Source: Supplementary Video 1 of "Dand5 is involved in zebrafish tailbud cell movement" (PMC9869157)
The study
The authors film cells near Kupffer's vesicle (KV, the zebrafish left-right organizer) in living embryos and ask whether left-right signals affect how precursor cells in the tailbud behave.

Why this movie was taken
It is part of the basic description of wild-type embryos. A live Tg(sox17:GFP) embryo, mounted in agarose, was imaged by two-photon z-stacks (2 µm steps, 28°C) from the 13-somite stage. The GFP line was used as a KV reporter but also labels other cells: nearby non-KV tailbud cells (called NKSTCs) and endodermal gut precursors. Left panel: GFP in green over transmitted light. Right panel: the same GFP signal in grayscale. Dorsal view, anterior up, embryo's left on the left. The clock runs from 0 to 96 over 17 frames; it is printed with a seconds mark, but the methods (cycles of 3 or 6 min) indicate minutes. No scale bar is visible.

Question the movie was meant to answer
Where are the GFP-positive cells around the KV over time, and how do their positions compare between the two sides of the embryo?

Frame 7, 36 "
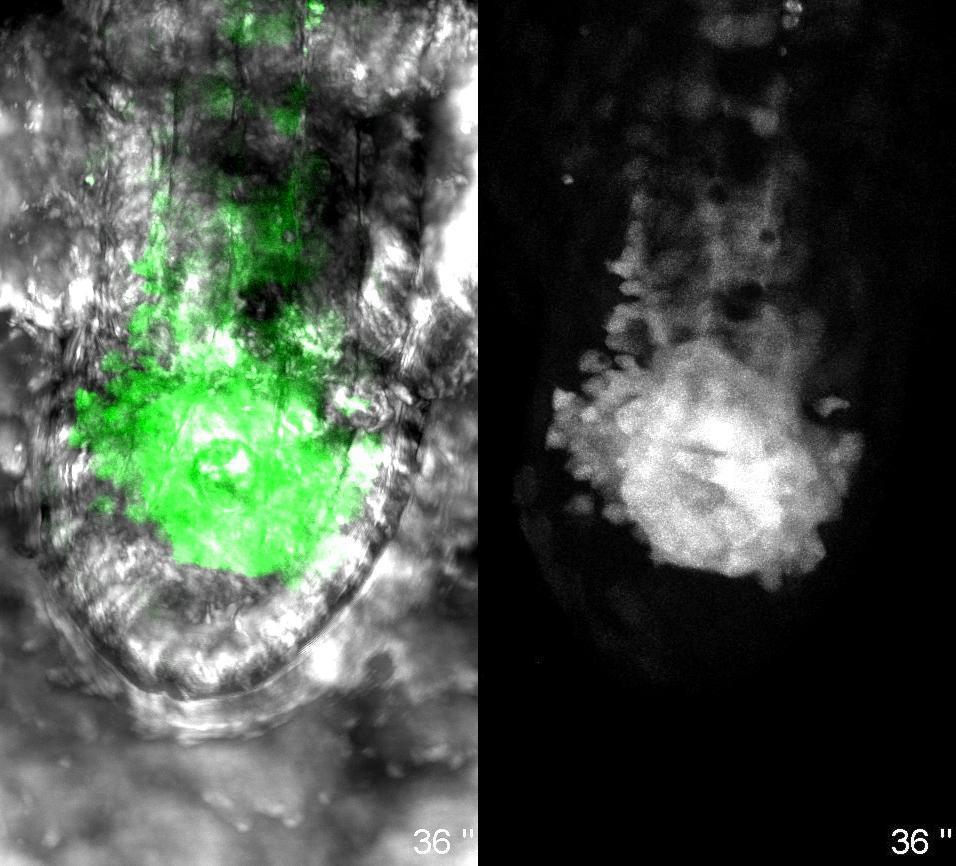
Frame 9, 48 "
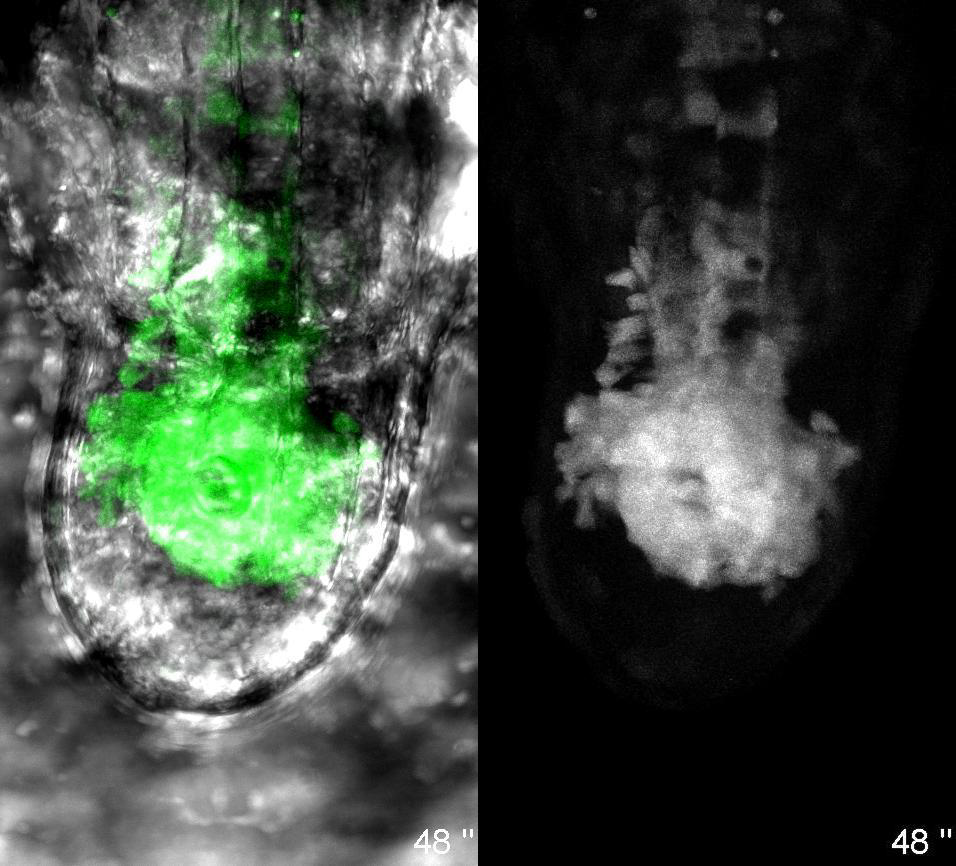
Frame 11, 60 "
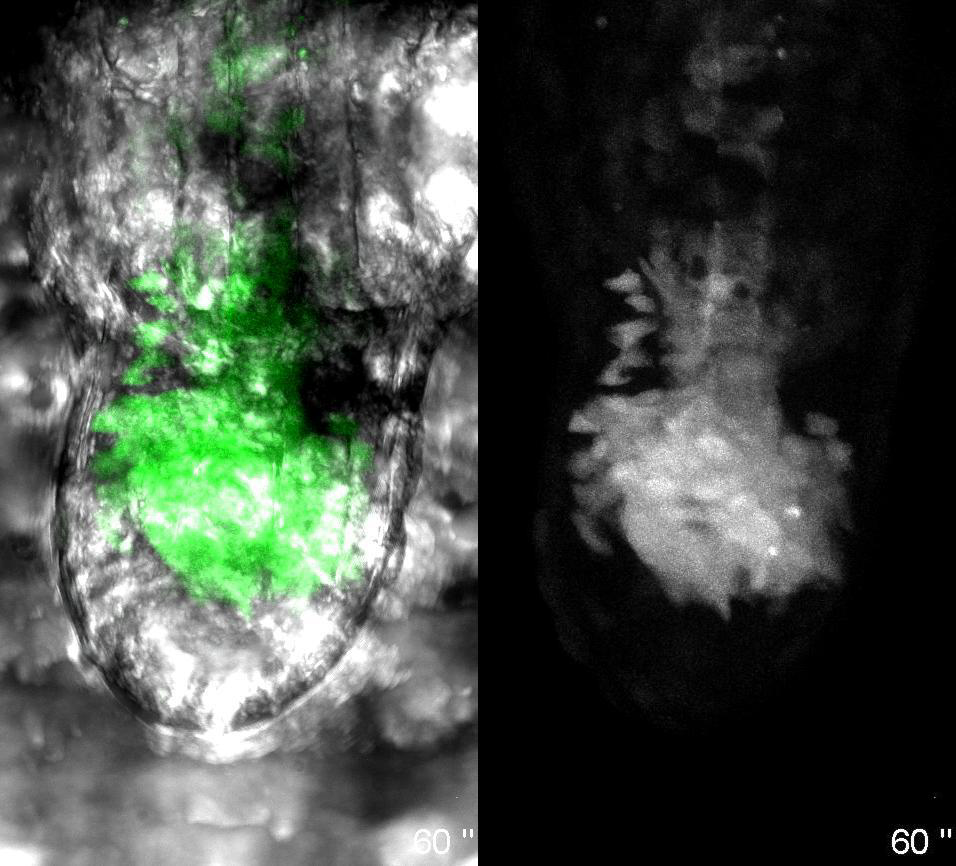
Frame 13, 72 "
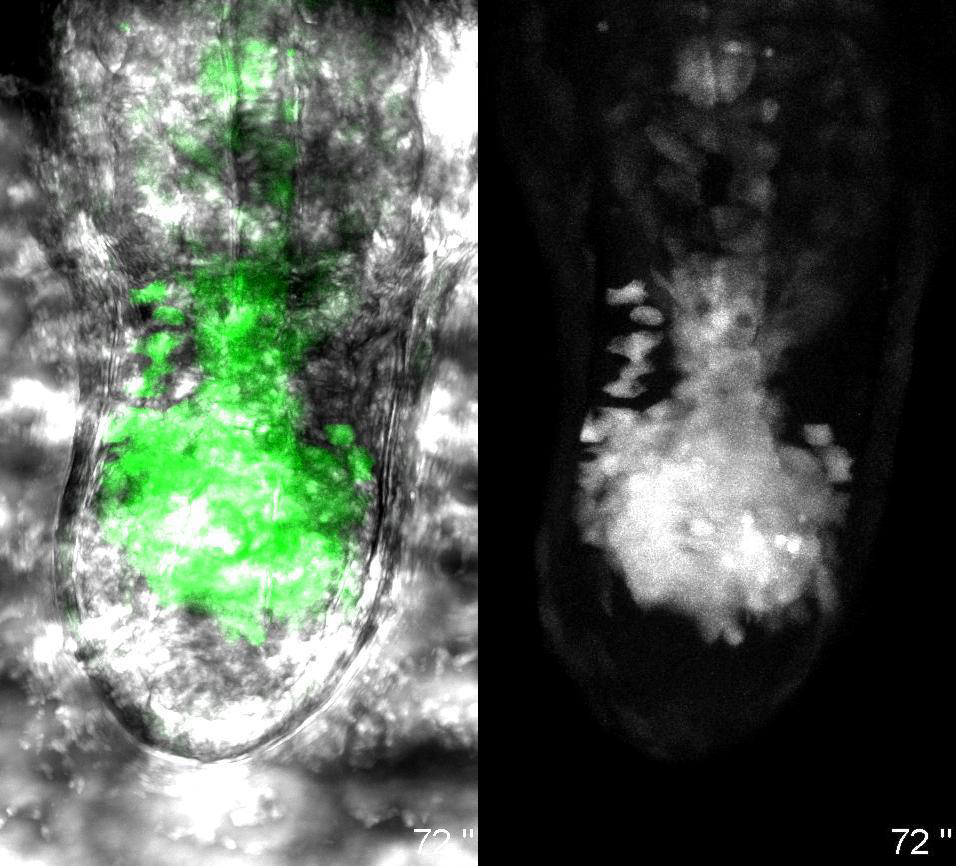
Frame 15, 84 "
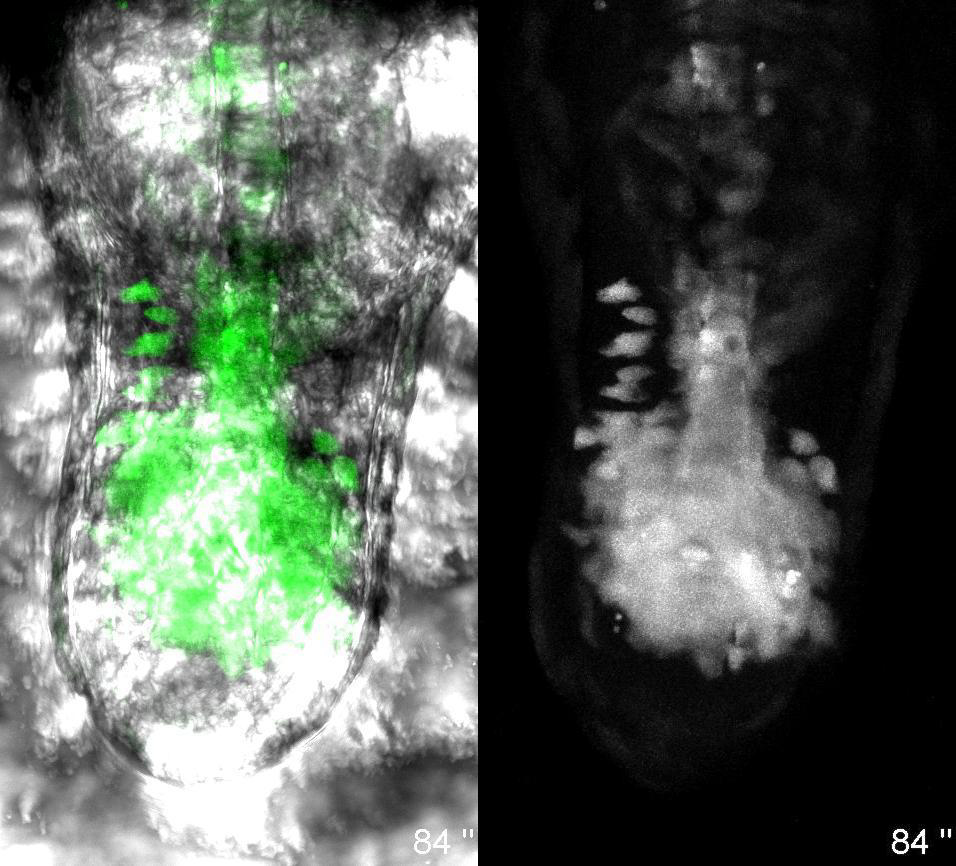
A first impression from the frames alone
A fan of oblique, elongated cells beside the midline disappears as the compact column forms, isolating the left file. Seen: at 54-66, elongated GFP-positive streaks splay forward and outward from the midline, mainly on the left. By 72 most are gone, the midline column has a cleaner edge, and an unlabelled gap divides it from the file. Inference: one left population may be splitting, with medial cells converging into the midline and lateral cells remaining as the file. This gives another origin for the asymmetric file: sorting of labelled cells, not only forward migration. The change falls near a general brightening and possible focal shift, so the fan may partly have left the imaged depth.

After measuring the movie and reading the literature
Narrowing midline tissue leaves left file standing apart
In this zebrafish tail, a faint fan of labelled cells beside the midline fades as a narrow column forms, probably the future gut, and a row of brighter cells on the left, already recognisable before the fan faded, is left standing apart.

This reporter labels several tissues near the Kupffer's vesicle: the vesicle, tailbud cells the paper calls NKSTCs, and gut precursors. Does the fan beside the midline split to give the left file, or do two groups overlap and come apart? The decisive tests, following single fan cells and marking endoderm, cannot be run on these projections.

The observation holds in this one embryo. Dim oblique streaks lie between file and midline at 48-66 and fade while a dark gap opens. The gap deepens from 0.47 of file brightness at 48 to 0.24 at 66 and 0.06 at 96. The left column edge recedes from 9.8 to 24.6 µm from the file over 54-96, and similarly at two other thresholds.

Two results limit this. A non-uniform brightness step with changed focus falls at 66-72, and only 2.8 of the 14.8 µm opens before it, with none from 60 to 66. Yet fan signal drops 42-49% before the step, and the column narrows from 31.4 to 22.6 µm after it. Also, the right edge is steady only from 66; earlier it moves inward at two thresholds and not at a third. Left-only movement is therefore not established.

The splitting idea is weakened, not excluded. Four of four hand-assigned file peaks are present from 36 to 96, before and after the fan fades. The paper's photoconversion gives the posterior cluster mostly somite fate. Against my reading, the authors' left tracks in Video 2, apparently the same embryo, also drift medially, and one ends near the column flank; tracks were not counted.

The fan resembles converging endoderm. In the one independent movie at this stage, Video 3, arms on both sides close into a midline column with bright compact cells outside them, judged by eye. Dim right-sided streaks also appear in the main movie. Published sox17:EGFP endoderm narrows to a rod at this stage (PMC5450312), measured in trunk.

My conclusion, at about 70%, is that gut-precursor convergence exposes a file that was already there. Fading, narrowing and the pre-existing file are seen; endoderm identity, separate lineage and the cause of the left-heavy look are untested. Mutants cannot be judged, because Video 5 ends too early. The paper separates the two cell types and shows these frames but does not describe the fan. What is left as new is a local description: the file's isolation here may partly reflect narrowing of neighbouring tissue.

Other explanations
A. Reader's version: one left population splits, medial cells to the column, lateral cells to the file. About 12%. For: file and sheet touch and look continuous up to 48; tracked left cells drift medially and one path ends near the column flank. Against: 4 of 4 file peaks are recognisable from 36, before the fan fades; the file is brighter and more compact; the paper's Kaede conversion gives the posterior cluster 88% somite fate, 241 cells in 10 embryos, though that does not label these fan cells. Untested: lineage.
B. Focus or depth change is the main cause. About 10%; likely a contributor. For: non-uniform brightness step and changed focus at 66-72; 12.0 of 14.8 µm of gap widening falls at or after the step. Against: fan signal drops 42-49% before it, and the column keeps narrowing for 24 min after it (31.4 to 22.6 µm).
C. Roll of the tail hides one side's sheet behind the column. About 8%. For: left-heavy fan, right arm dim, only the left edge moves after 66. Against: at 40-50% thresholds the right edge also moved inward at 54-66. Video 3 closes bilaterally, but cannot exclude roll in this embryo.

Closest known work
PMC5450312 (nearest; passages opened): Tg(sox17:EGFP) endoderm narrows bilaterally to a midline mesenchymal rod through somitogenesis and leaves the monolayer from 11 somites. Same reporter, stage and kind of movement; differs in measuring trunk, with no NKSTC file in the passages read. Left as new: only the local description that narrowing beside the KV exposes the left file, measured in one embryo.
PMC9869157 (source, opened): separates NKSTCs from gut precursors; does not describe the fan or its closure.
PMC12211557 (passages opened): KV-derived sox17:EGFP cells disperse after KV collapse around 14 somites and go towards the tail tip; same reporter and time, different cells and direction.
PMC8863375 (abstract only): notochord-endoderm separation; a different event.

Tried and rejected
Automatic tracing of the Video 3 arms jumped between structures and then crashed, so Video 3 is judged by eye. Column edges at 42-48 are threshold-dependent (left edge -0.3 to 22 µm from the file) and not used. The column core position was searched in a window tied to the file, so its constancy is not evidence. The tail outline could not be found reliably as a fixed reference; therefore file and column motion are only relative to each other. Template matching of V1 to V2 did not single out the matching time (scores 0.88-0.93 with higher neighbours), so same-embryo identity rests on matching cell patterns. Video 2 has 18 distinct time points (17 jumps), so it gave no finer sampling. Colour-class means of the tracks pool different cells and are weak evidence on file origin.

